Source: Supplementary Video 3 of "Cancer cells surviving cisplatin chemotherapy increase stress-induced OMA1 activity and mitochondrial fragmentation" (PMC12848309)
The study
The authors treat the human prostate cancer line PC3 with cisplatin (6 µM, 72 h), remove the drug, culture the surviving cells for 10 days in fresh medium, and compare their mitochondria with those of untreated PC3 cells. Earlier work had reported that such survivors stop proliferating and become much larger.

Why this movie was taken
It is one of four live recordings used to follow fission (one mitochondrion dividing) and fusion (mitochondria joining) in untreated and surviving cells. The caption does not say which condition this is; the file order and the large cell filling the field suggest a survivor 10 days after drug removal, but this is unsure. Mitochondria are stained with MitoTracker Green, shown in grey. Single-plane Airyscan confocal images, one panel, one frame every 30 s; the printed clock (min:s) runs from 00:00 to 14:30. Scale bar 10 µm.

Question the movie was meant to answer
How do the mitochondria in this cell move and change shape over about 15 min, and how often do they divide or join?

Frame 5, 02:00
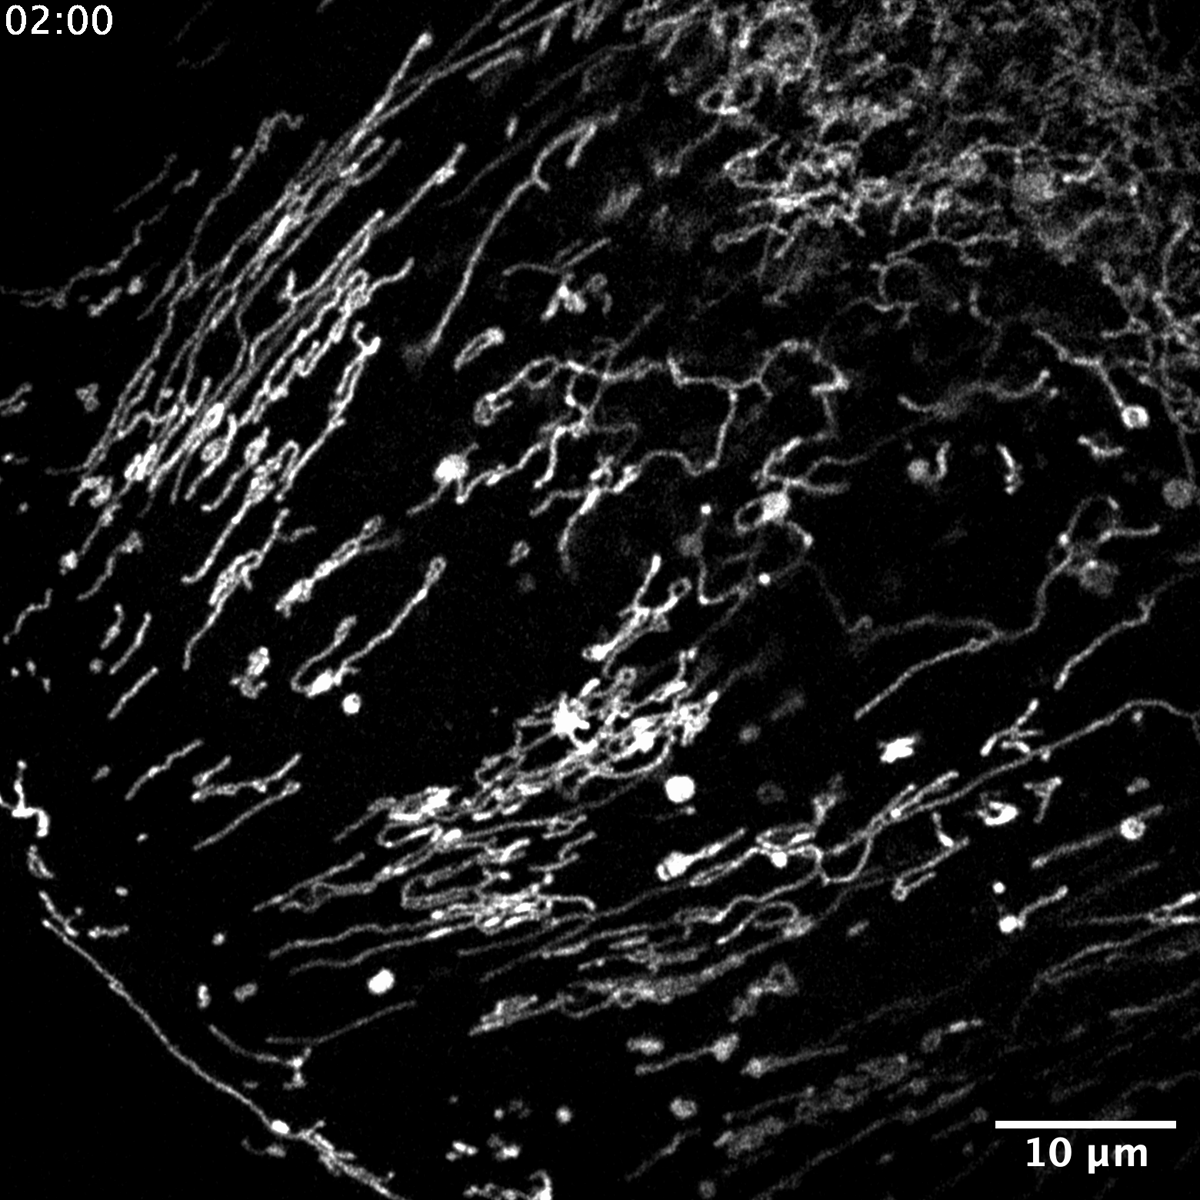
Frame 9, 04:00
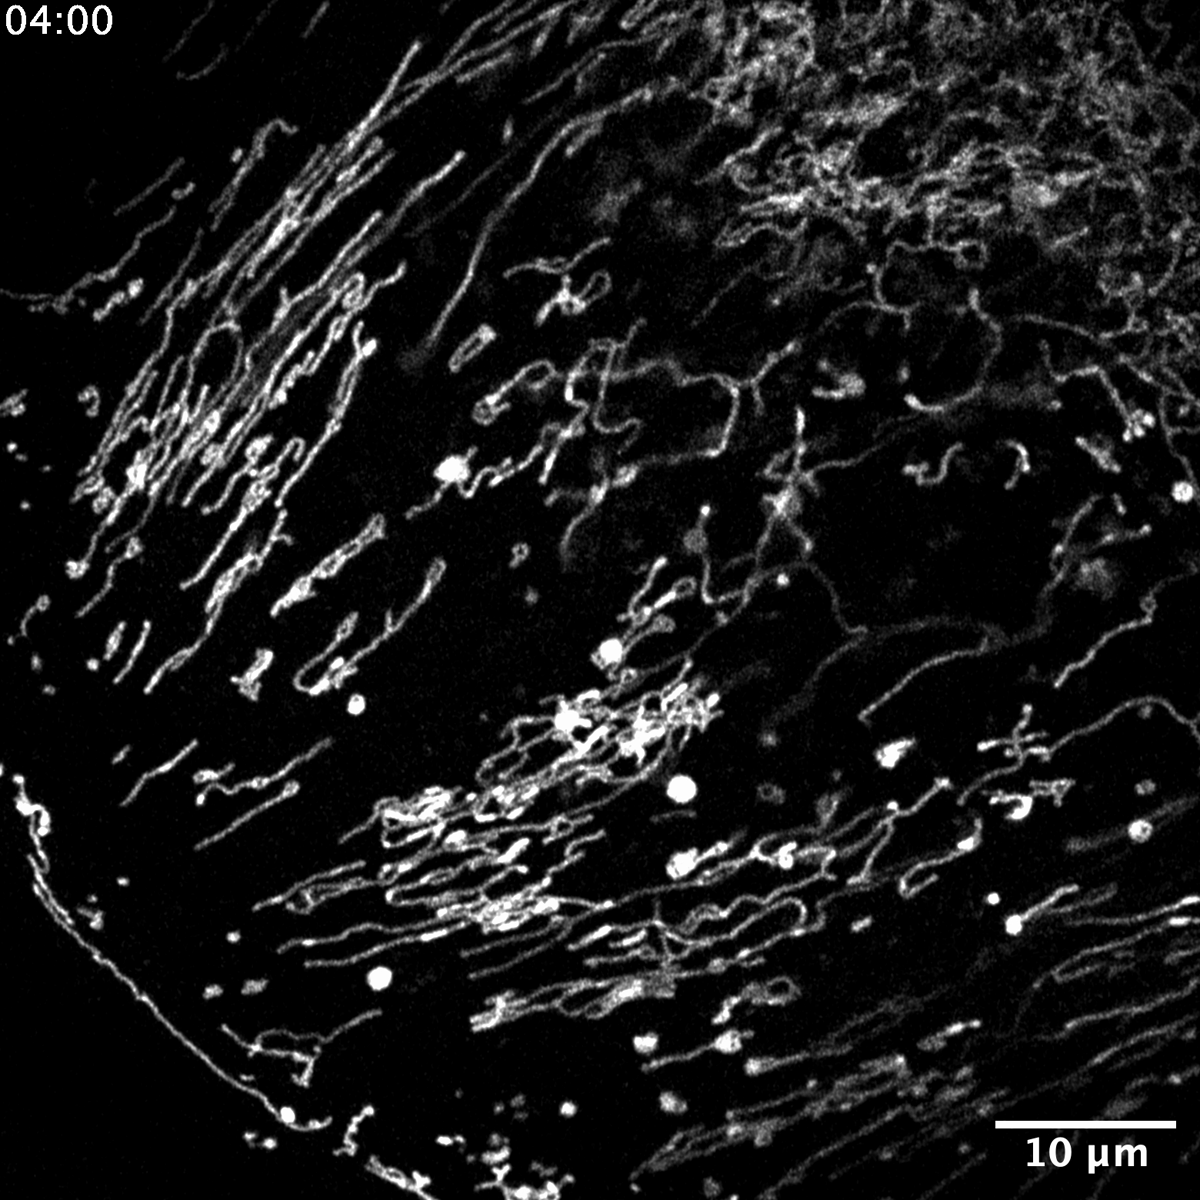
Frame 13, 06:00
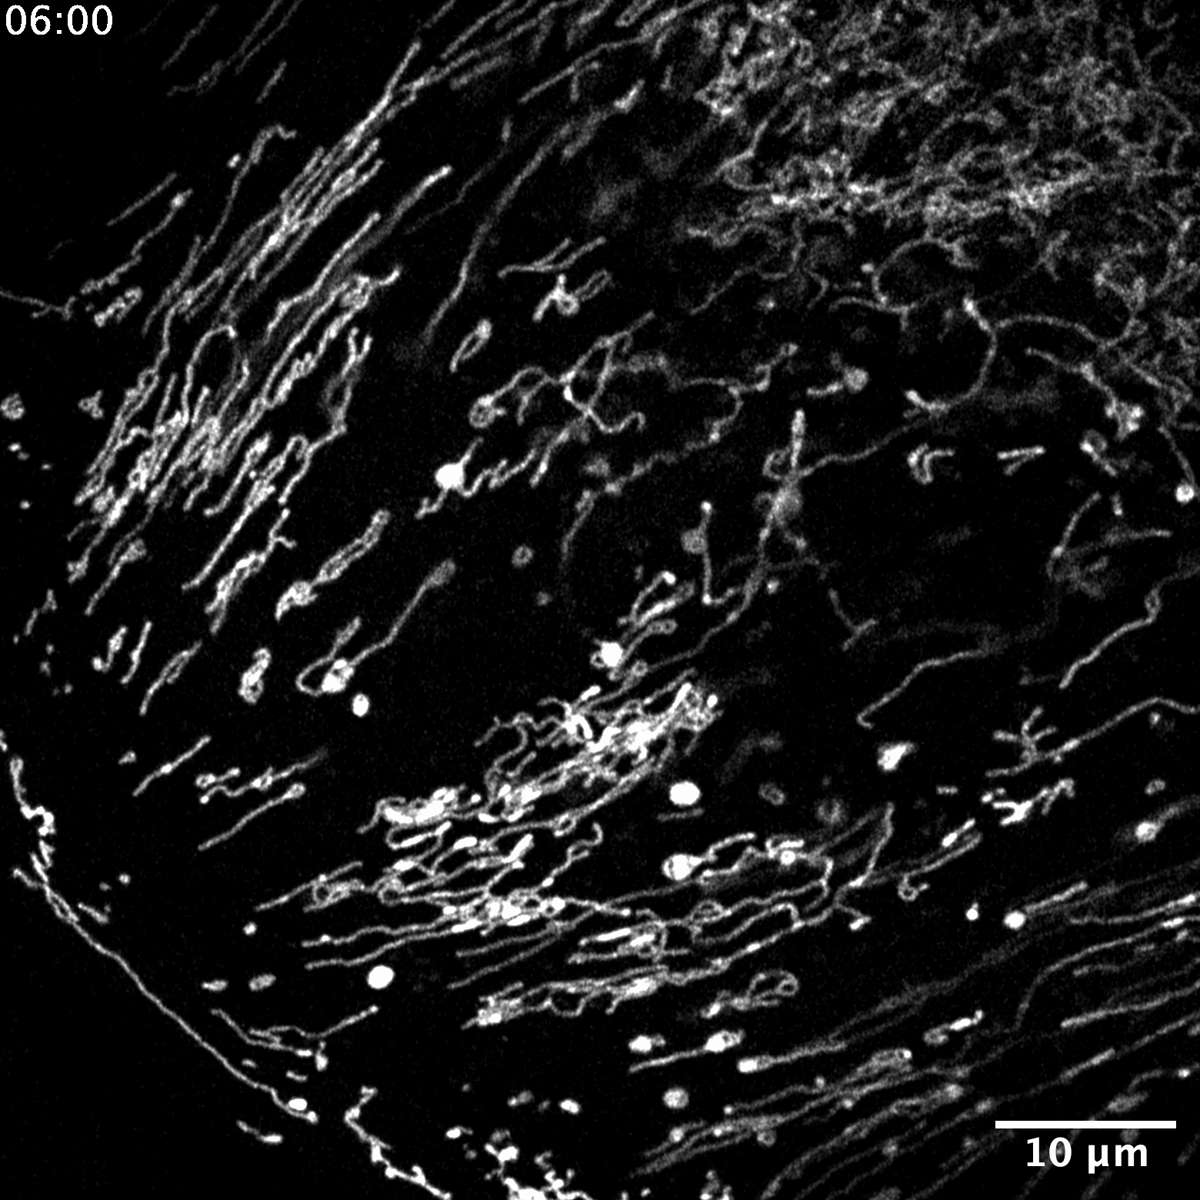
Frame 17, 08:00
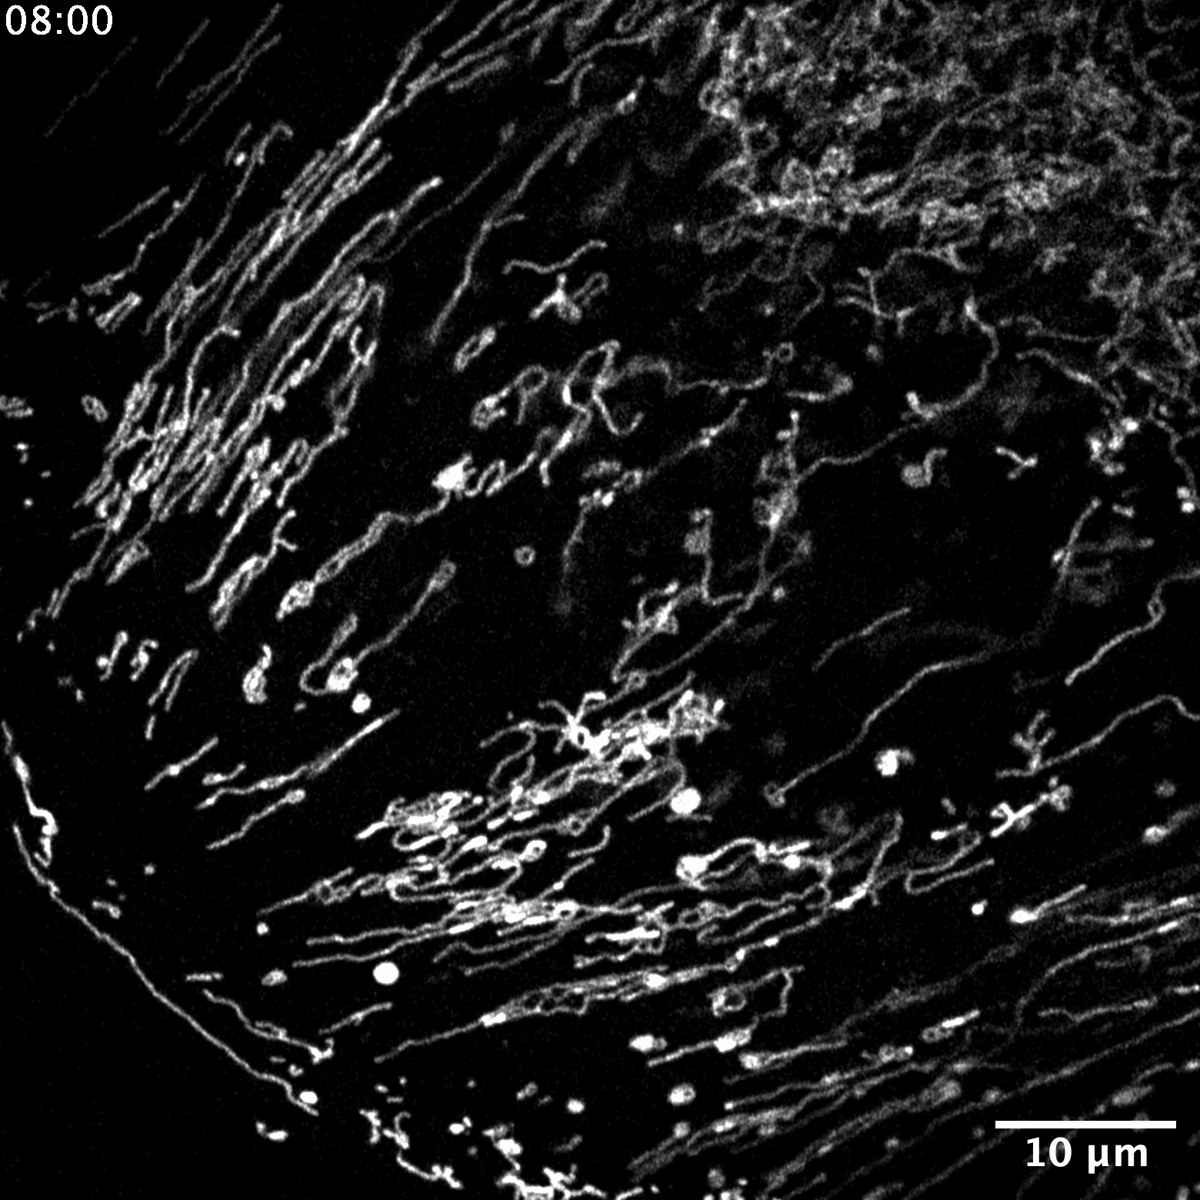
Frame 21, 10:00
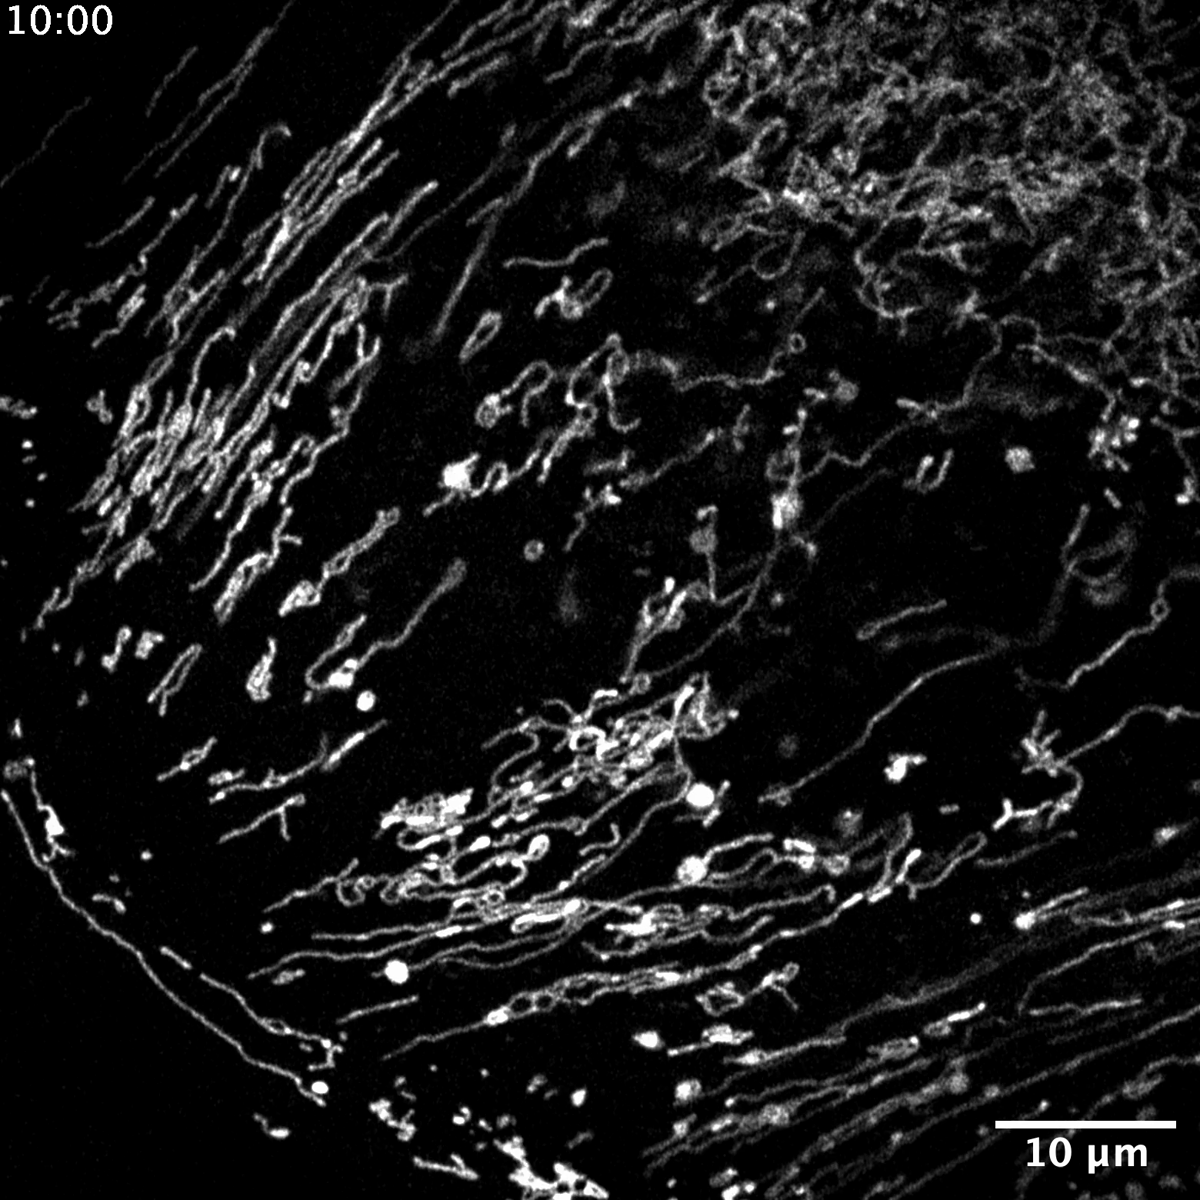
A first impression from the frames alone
A round body is replaced within 30 s by a straight rod that leaves the network and runs outward. Seen: a compact body lasts to 06:00. At 06:30 it is gone, and a bright rod about 6.5 µm long starts within about 1 µm of its place. The rod bulges at 07:00, then shifts about 11 µm outward by 08:00. Inference: a sphere is pulled out and detached as transport cargo, so rounding may be a step before release. Geometry (assuming a body about 1.5 µm wide and a tube about 0.4 µm wide): membrane area would roughly match, but a filled sphere would have to lose more than half its volume in 30 s. Either water leaves fast or the body was a coiled tubule. Identity across the 30 s gap is inferred.

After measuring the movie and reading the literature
Round mitochondrion probably stretches into a travelling rod
Once, in one cell presumed to have survived chemotherapy, a bright ball-shaped mitochondrion vanished within 30 seconds just as a thin 7-micrometre rod appeared beside it and ran outward to another mitochondrion, so the ball was probably pulled out into the rod.

The decisive test, following the organelle through the 30 s gap or in depth, cannot be made with this film, and the event was seen once: one cell, one of four movies. Within that limit the observation is sound.

For several minutes a bright round body about 1.2 µm wide, with a small ring against it, sits at the edge of a mitochondrial cluster. In the next frame it is gone, and a straight rod 6.7 µm long lies beside its old place, its rear end about 1 µm away. The rod shortens to 4.4 µm with a bulge, lengthens to 7.1 µm and moves outward in uneven steps of at least 0.05-0.20 µm/s. At 08:00 it meets the inner tip of another mitochondrion and stays against it. Whether they fuse is not shown.

That body and rod are one organelle is inferred, at 75-80%. For it: the body is the only large isolated object lost and the rod the largest gained in that step; of 27 flagged losses of persistent round bodies in four movies only this one left the place dark; focus and registration were steady. Against it: the rod shows only 65-77% of the lost signal, although the body was clipped; the bright rod itself largely vanishes in one step at 14:00, so objects can leave this plane quickly; and a second body 3-4 µm away opened into a loop in the same minute.

The first reader's mechanism goes further than the pictures. Outward, uneven motion fits microtubule motors, but none were imaged. A prior link to the network, and so release, is not resolved. Rounding as a step before release rests on one case, while other round bodies stay put. The volume puzzle applies only to a solid ball; a coil or cup would simply unfold, and uncoupled spheroids elsewhere are often cup-shaped. Re-rounding is at most partial: a bulb at 11:30-12:30 that may be overlap, and an uncertain earlier cycle at 01:30-03:00.

The source passages and the one figure of the live experiment report fission and fusion rates, not this. The nearest opened paper describes thin tails pulled from round mitochondria by force; kinesin-driven tubules, length changes in transport and sphere-tubule transitions are also known. What remains new is that the whole body, not a tail, seems to have become the rod. It is a single example of known tension-driven reshaping, with no claim about cisplatin survivors: the treatment is inferred and there is no fair control.

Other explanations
1) Body left focus while a rod arrived from another plane: against, coincidence in one step within about 1 µm and steady focus; for, the bright rod itself vanished in one step at 14:00, and a cell this thick allows it; about 15%.
2) Rod came from the nearby tubules or crowded cluster (including the second body opening in the same minute) while the round body moved elsewhere: nearby tubules at (640,600) and (660,625) remain and no comparable new round body was found, but losses inside the cluster are invisible to; about 5-10%.
3) Focus jump, splice or drift of the whole frame: rejected.
4) Rapid water loss from a solid sphere versus unfolding of a coil or cup: not separable; unfolding favoured about 65:35 (inference).
5) Thin tubule pulled from a sphere that stays (dynamic tubulation, tail-autotomy): does not fit, no sphere remains at the site.

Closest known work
NEAREST: PMC10998583 (opened, passages): pulling force draws a thin tail from a round mitochondrion, the tail then disconnects, fuses elsewhere or retracts. Same: tension, round body plus thin tubule. Differs: the body stays; here no body remains at the site.
PMC7478960 (opened, passages): KIF5B pulls thin tubules outward from mitochondria; these fuse with others. Differs: tubule grows from a parent that stays.
PMC6013701 (opened, passages): rod mitochondria shorten in about 80% of retrograde runs and can re-extend. Differs: rods throughout, smaller changes.
PMC12211560 (opened, passages): model of sphere-tubule transition without fission/fusion; its time-lapse shows tubule to sphere under photodamage. Differs: opposite direction, no transport.
PMC5762872 (opened, passages): uncoupled tubules become indented, often cup-shaped spheroids within minutes, without fission. Differs: drug-induced, tube to globule.
PMC8942278 (opened, passages): tensile force turns tubules into pearls in ms to s. Differs: opposite direction.
LEFT AS NEW: one example of an apparently whole round mitochondrion becoming a moving rod with no parent sphere left. Ten searches, openly licensed papers only.

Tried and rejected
Whole-frame focus jump, drift or splice at frames 13-16. Other isolated sources for the rod. Repeats by automatic body tracking: 26 of 27 flagged losses of persistent bodies keep 0.62-1.02 of their signal, so they are threshold or shape changes. The largest lost/gained pair of the film, 00:00-00:30 at (864,748), is a bright folded mitochondrion that shifted about 2 µm and stayed folded. In Video 4, two of the top-ranked changes were inspected and are curved or short tubules moving or refolding; the rest were not inspected. Fluorescence conservation as proof of identity: short by 23-35% and uninterpretable with a clipped body and one plane. Full reversibility: withdrawn, since the late bulb is partial and may be overlap.

